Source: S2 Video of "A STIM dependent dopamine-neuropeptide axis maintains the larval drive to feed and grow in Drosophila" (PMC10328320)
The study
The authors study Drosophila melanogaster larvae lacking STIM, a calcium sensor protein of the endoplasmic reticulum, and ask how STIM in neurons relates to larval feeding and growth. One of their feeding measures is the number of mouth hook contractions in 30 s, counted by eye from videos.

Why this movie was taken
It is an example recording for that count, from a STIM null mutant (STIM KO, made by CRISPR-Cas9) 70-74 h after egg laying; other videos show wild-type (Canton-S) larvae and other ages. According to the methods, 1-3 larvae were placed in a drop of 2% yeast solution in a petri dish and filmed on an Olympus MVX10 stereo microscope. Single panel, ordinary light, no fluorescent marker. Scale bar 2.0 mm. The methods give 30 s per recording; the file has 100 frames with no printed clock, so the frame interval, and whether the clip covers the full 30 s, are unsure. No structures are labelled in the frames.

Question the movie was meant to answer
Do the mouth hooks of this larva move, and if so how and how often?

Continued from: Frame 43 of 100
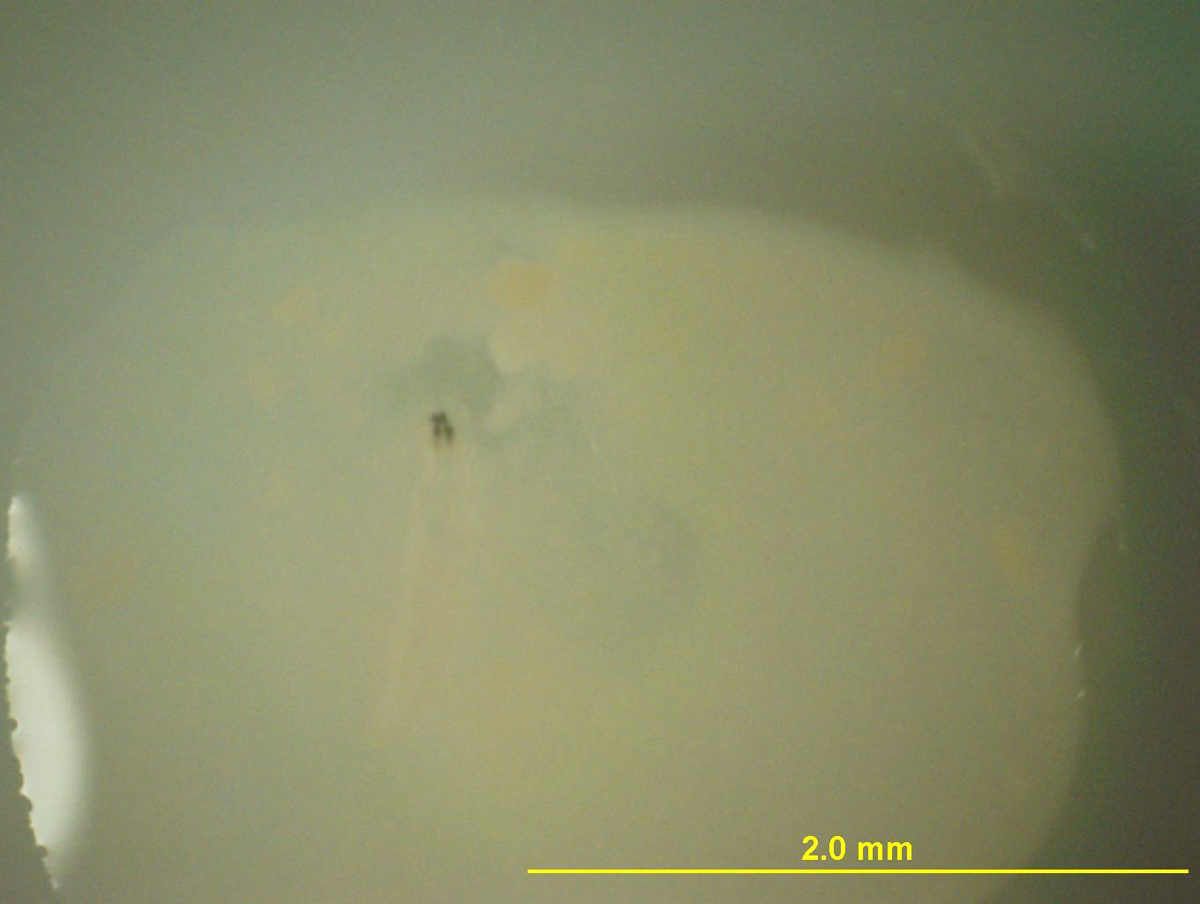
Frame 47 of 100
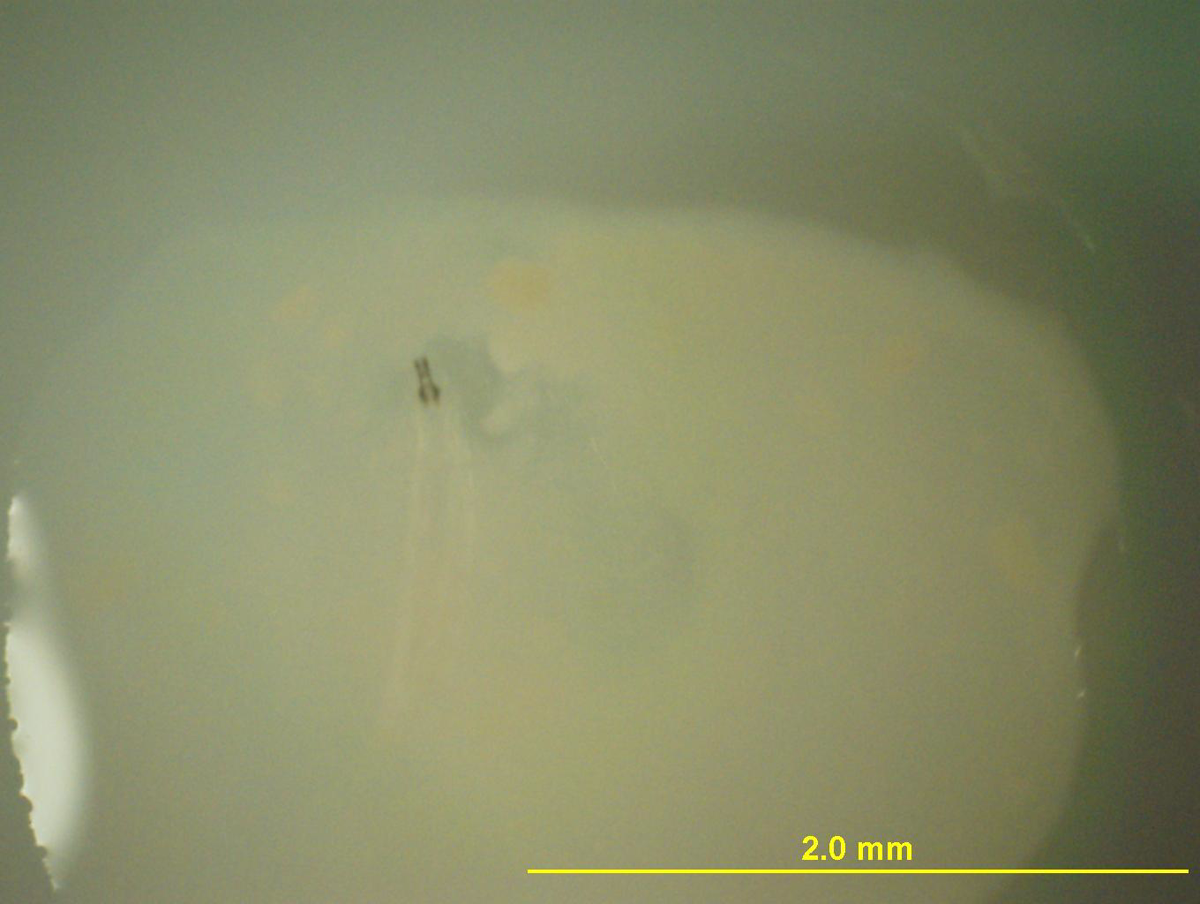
The STIM null larva is making its fifth reach, confirming that the change at frame 43 was early hook elevation rather than a rolled head. The hooks unfold first: between frames 43 and 44 the tips move about 0.03 mm forward while the rear of the skeleton stays put. The whole skeleton then advances at nearly fixed length, about 0.12 mm by frame 47 and fastest in the last interval. Hook elevators probably fire before the body-wall muscles and protractors carry the head out. The pale flanking lines extend forward with it while the visible rear of the trunk barely shifts, again favouring extension of the anterior body over crawling.

The reach runs along the edge of the murky patch that faces away from the clump. The patch stays where it was as the head arrives, further supporting cleared yeast. This opening comes about 15 frames after the last, the longest interval so far, roughly 4.5 s if the clip spans 30 s. The hooks are still out, so the closure count stays at four.

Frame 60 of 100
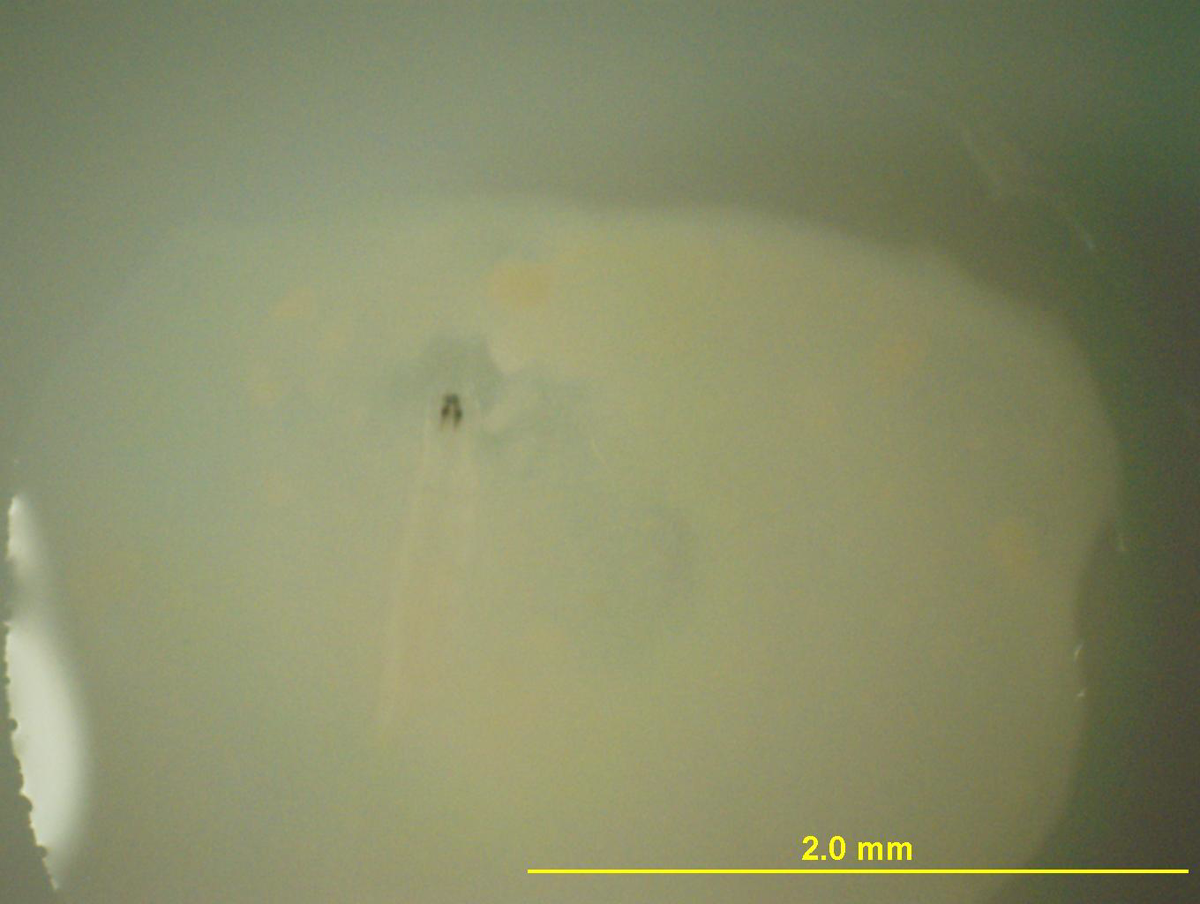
The STIM null larva finishes its fifth stroke and makes a sixth with almost no rest between them, so the long pause before stroke five was not the start of a steady slowdown. In stroke five the head extends a little farther, swinging away from the clump by frame 49. The hooks then fold within a single interval, by frame 50, with the head still at full reach; only afterward does the skeleton slip back, about 0.06 mm by frame 52. Hook depressors therefore lead the retractors here, as in stroke three.

The hooks are already unfolding at frame 53 as the skeleton finishes drawing back. It then advances about 0.07 mm to full reach near frame 56, and from frame 58 the hooks fold while the skeleton retracts, about 0.1 mm by frame 60. Opening during drawback repeats stroke three, but this time closure and retraction run together, so the order is only partly fixed. Between strokes the head swings back toward the clump, probably by asymmetric body-wall contraction. The fluid on the side just raked looks no clearer of yeast than before.

The count is at least six closures; if the clip spans 30 s, that is about one every 3 s. Larvae in other studies often feed faster, but the timing is uncertain and only the matched wild type can show a deficit.

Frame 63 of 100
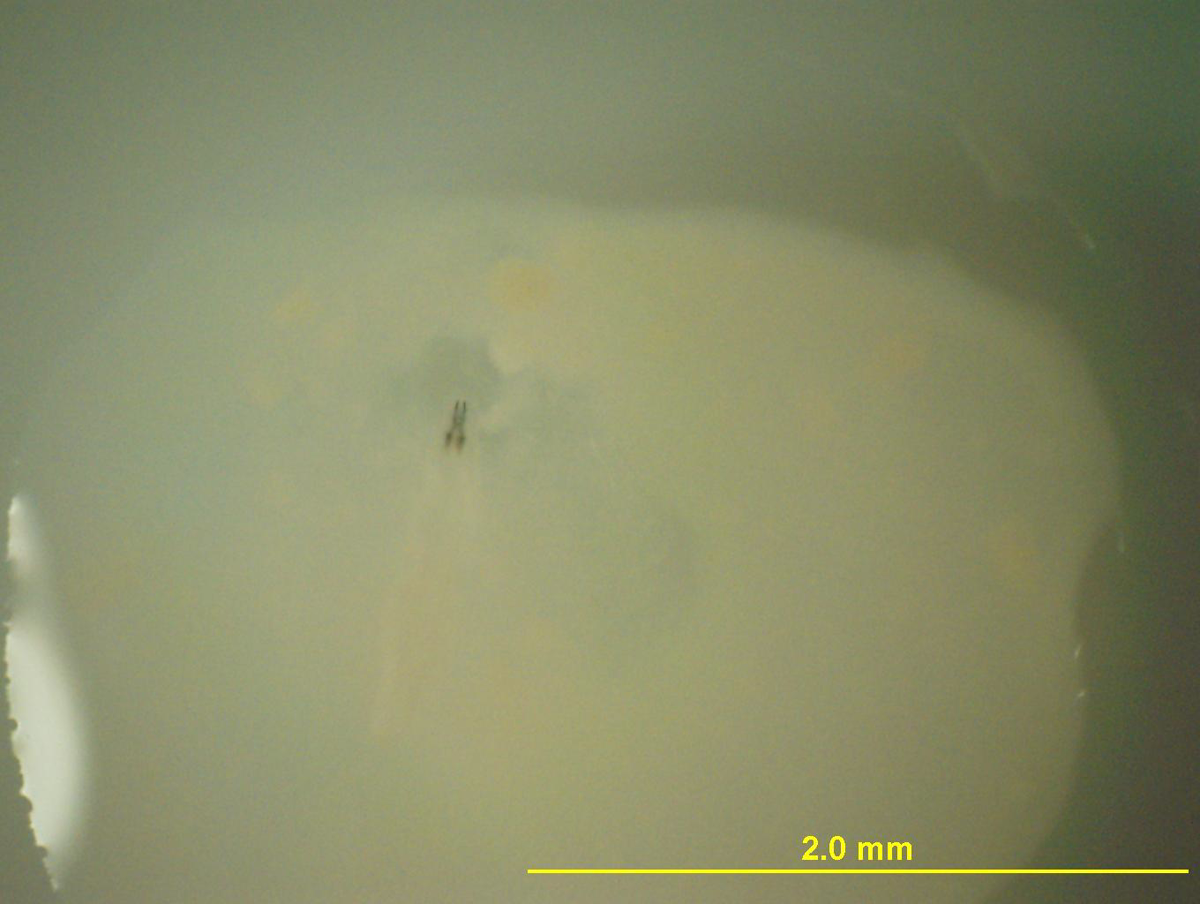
The STIM null larva opens its hooks for a seventh stroke while still retracting from the sixth, so it again skips the rest. Between frames 60 and 62 the rear of the skeleton slides back about 0.08 mm, mostly in the first interval. The unfolding hooks lengthen the visible mouthparts from about 0.10 to 0.15 mm, so the tips drop back only about 0.03 mm. By frame 63 the skeleton has almost stopped, with hooks out and angled slightly toward the clump, ready for a reach that has not begun.

Strokes three, four and six also opened as the skeleton was being drawn back, whereas two and five followed a rest. Elevator motor neurons probably fire before the retractors finish in quick cycles, and the uneven timing may come from whether a rest is inserted. The pale flanking lines withdraw while the trunk's rear barely shifts, again fitting shortening of the anterior body. This opening comes about 8 frames after the last; the count remains six closures.

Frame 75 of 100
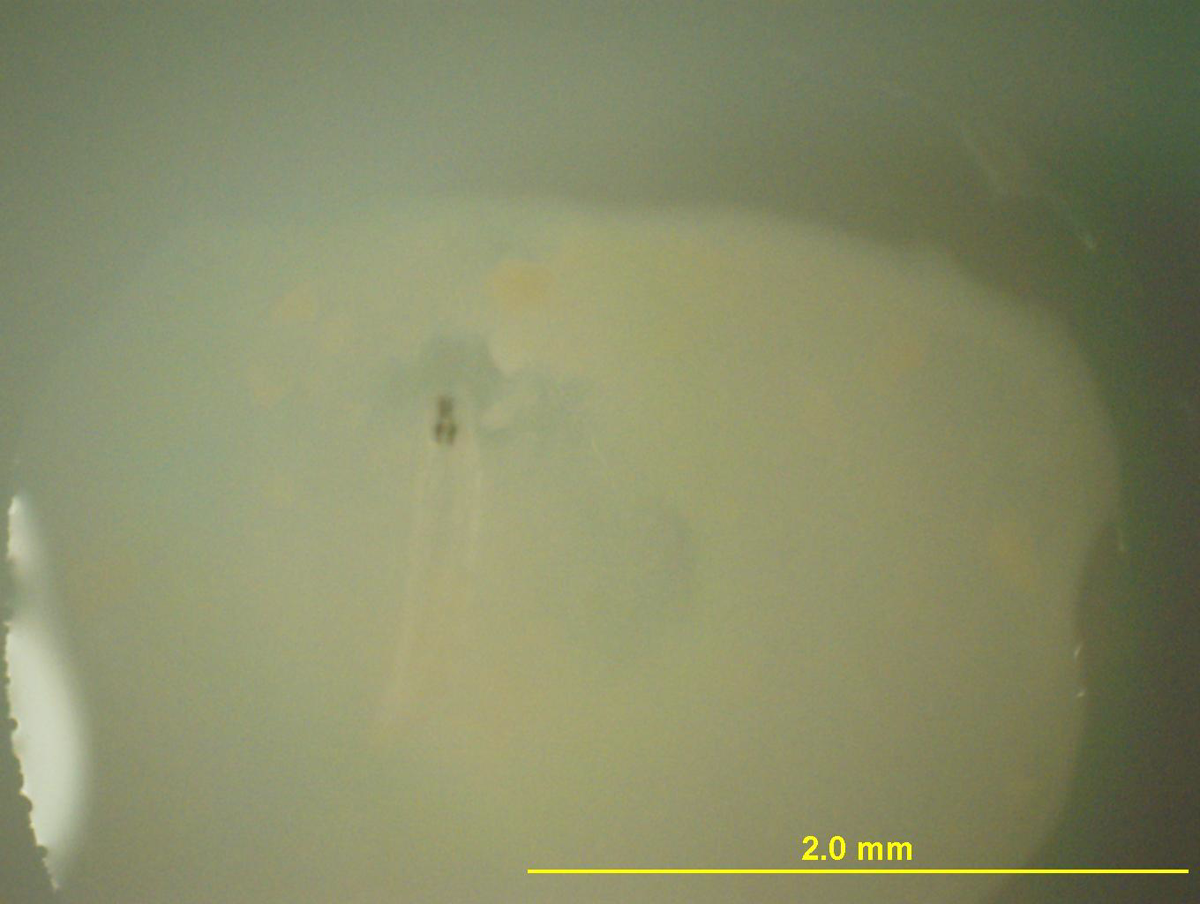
The STIM null larva completes a seventh stroke using its hooks with almost no head reach, then starts an eighth. The hooks stay out through frame 65 while the skeleton's rear holds its place. They are partly folded by frame 67 and form a compact arch by frame 68, so the reach I expected at frame 63 never appears. Hook elevation and depression can therefore run without a large protraction, which fits their separate motor nerve (PMC4529123). With the hooks still open the head swings about 0.07 mm away from the clump by frame 66, then returns part of the way as they fold, probably through asymmetric body-wall contraction.

After a short rest, the arch begins to part by frame 72 or 73. By frame 75 the tips are about 0.05 mm farther forward while the rear barely moves, so hook elevation leads again, as in stroke five. The front is blurred, which may mean moving hooks or a head out of focus.

The latest openings are roughly 12 to 13 frames apart, so a rest has returned. The count is at least seven closures; the eighth is still open.

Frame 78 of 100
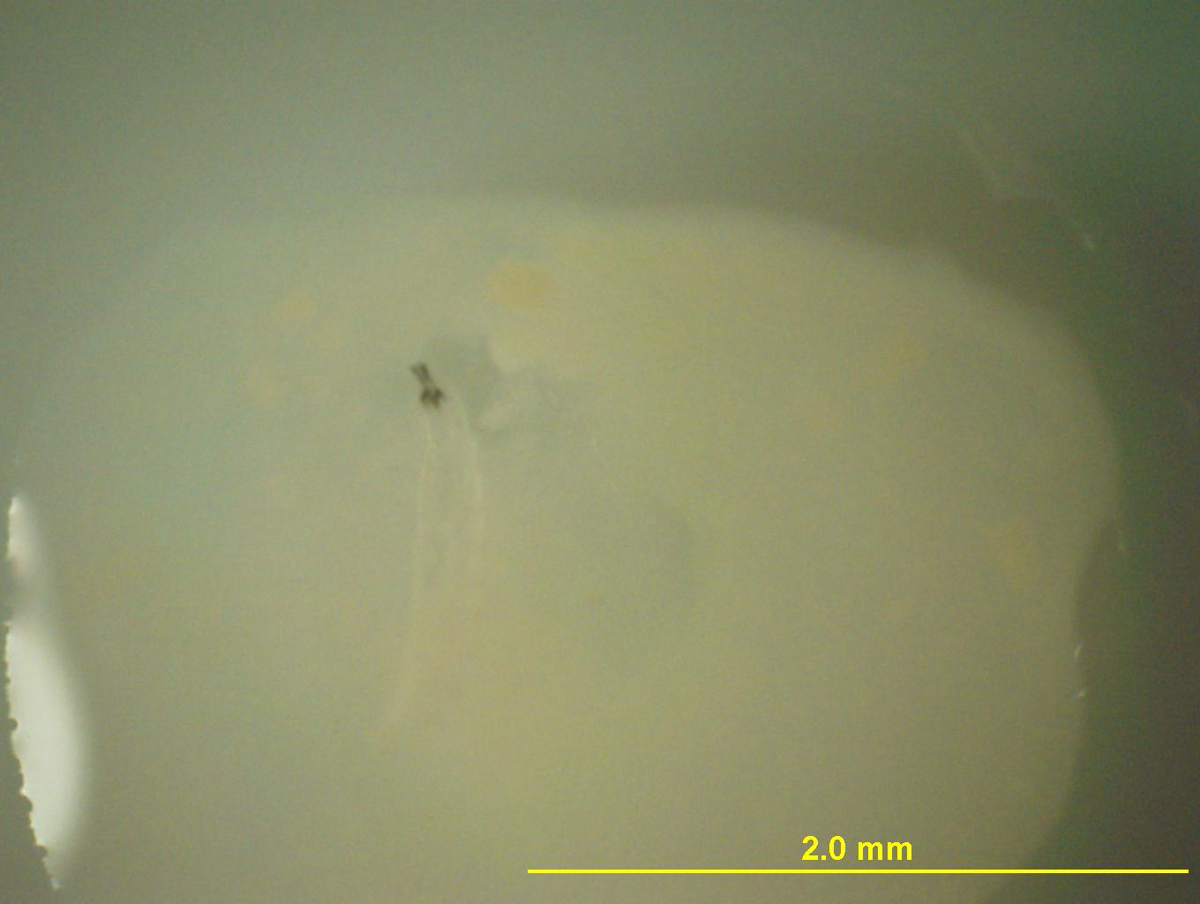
The STIM null larva carries its eighth stroke into a full reach, with the hooks already out before the head advances. The whole skeleton moves about 0.1 mm forward at nearly fixed length, fastest between frames 76 and 77. Strokes two and five, which also followed a rest, showed this order, so the circuit probably restarts with the hook elevators and then recruits the protractors and body wall.

The skeleton also pivots roughly 20 degrees away from the clump, its tips swinging farther sideways than its rear. The pale flanking lines lengthen and curve while the visible rear of the trunk holds still, which fits one-sided contraction steering an extending anterior body. The tips reach the edge of the murky patch facing away from the clump, as in stroke five.

The skeleton sharpens while still moving, so the blur at frame 75 was probably a head out of focus. The hooks remain out, and the count stays at seven closures.

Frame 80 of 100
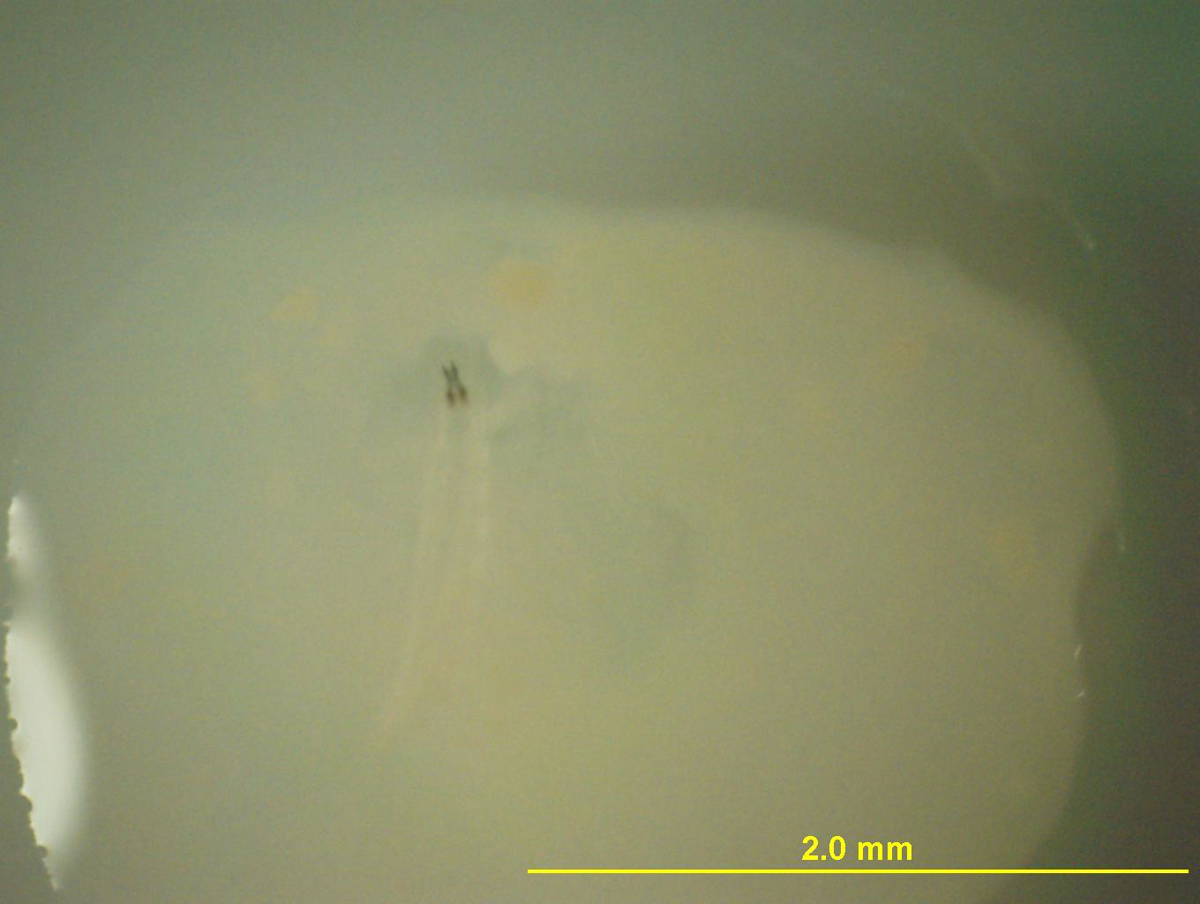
The STIM null larva holds its eighth stroke open and swings the head back toward the clump, instead of closing the hooks where they reached. By frame 79 the skeleton is still creeping forward about 0.01 to 0.02 mm; it then sweeps about 0.06 mm sideways in a single interval while slipping back only slightly. Its axis turns back too, from about 20 to 12 degrees away from the trunk's line. Protraction has therefore ended, but full retraction has not begun.

The flanking lines straighten while the visible rear of the trunk holds still, so body-wall muscles are probably reversing the bend, by contracting on one side or relaxing on the other. Steering can evidently run while the hooks stay raised. The sweep may rake yeast sideways or sample a new spot; the frames cannot separate these. The place just vacated looks no murkier than before the reach, so this stroke did not visibly clear yeast there.

The two tips, merged at frame 78, are now seen apart, probably because the head has rolled, pitched or come into focus. Closures remain at seven.

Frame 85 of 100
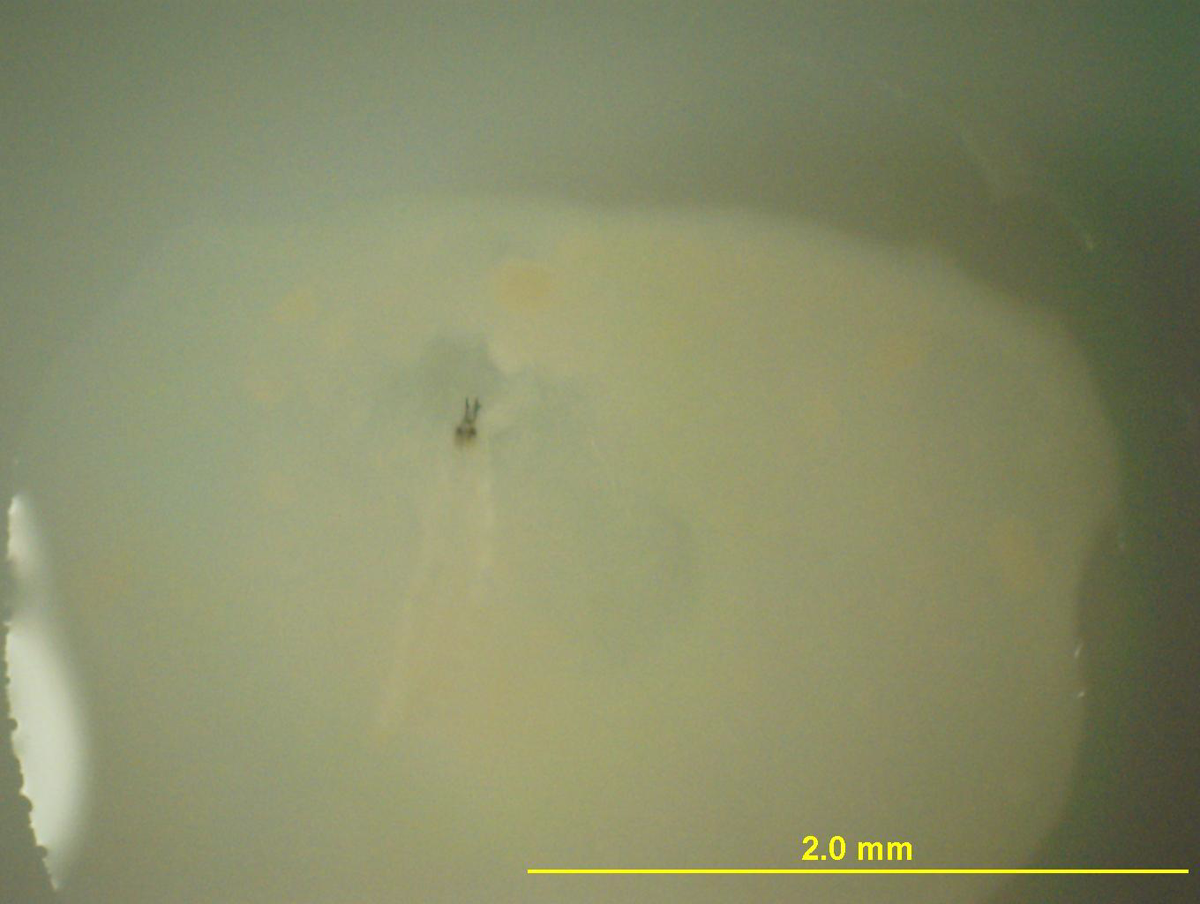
The STIM null larva closes its eighth stroke and launches a ninth with almost no rest. The mouthparts shorten from about 0.13 to 0.10 mm by frame 81 as the skeleton slips back about 0.03 mm, so the sideways sweep at frame 80 ended in hook depression, though the fold stops short of the compact arch. The hooks begin reopening at frame 82 while the skeleton is still being drawn back, and are out by frame 83 once its rear has stopped. The head then reaches about 0.09 mm forward by frame 84, again with elevation first.

By frame 85 the whole skeleton has jerked back roughly 0.15 mm, the fastest retraction seen so far, yet the hooks are out and angled toward the clump. Either retractors and body-wall muscles fired before the depressors, as in stroke four, or the hooks closed and reopened between frames. The flanking lines withdraw while the trunk's rear holds, and the murky patch stays ahead. The count is at least eight closures, with the ninth unresolved.

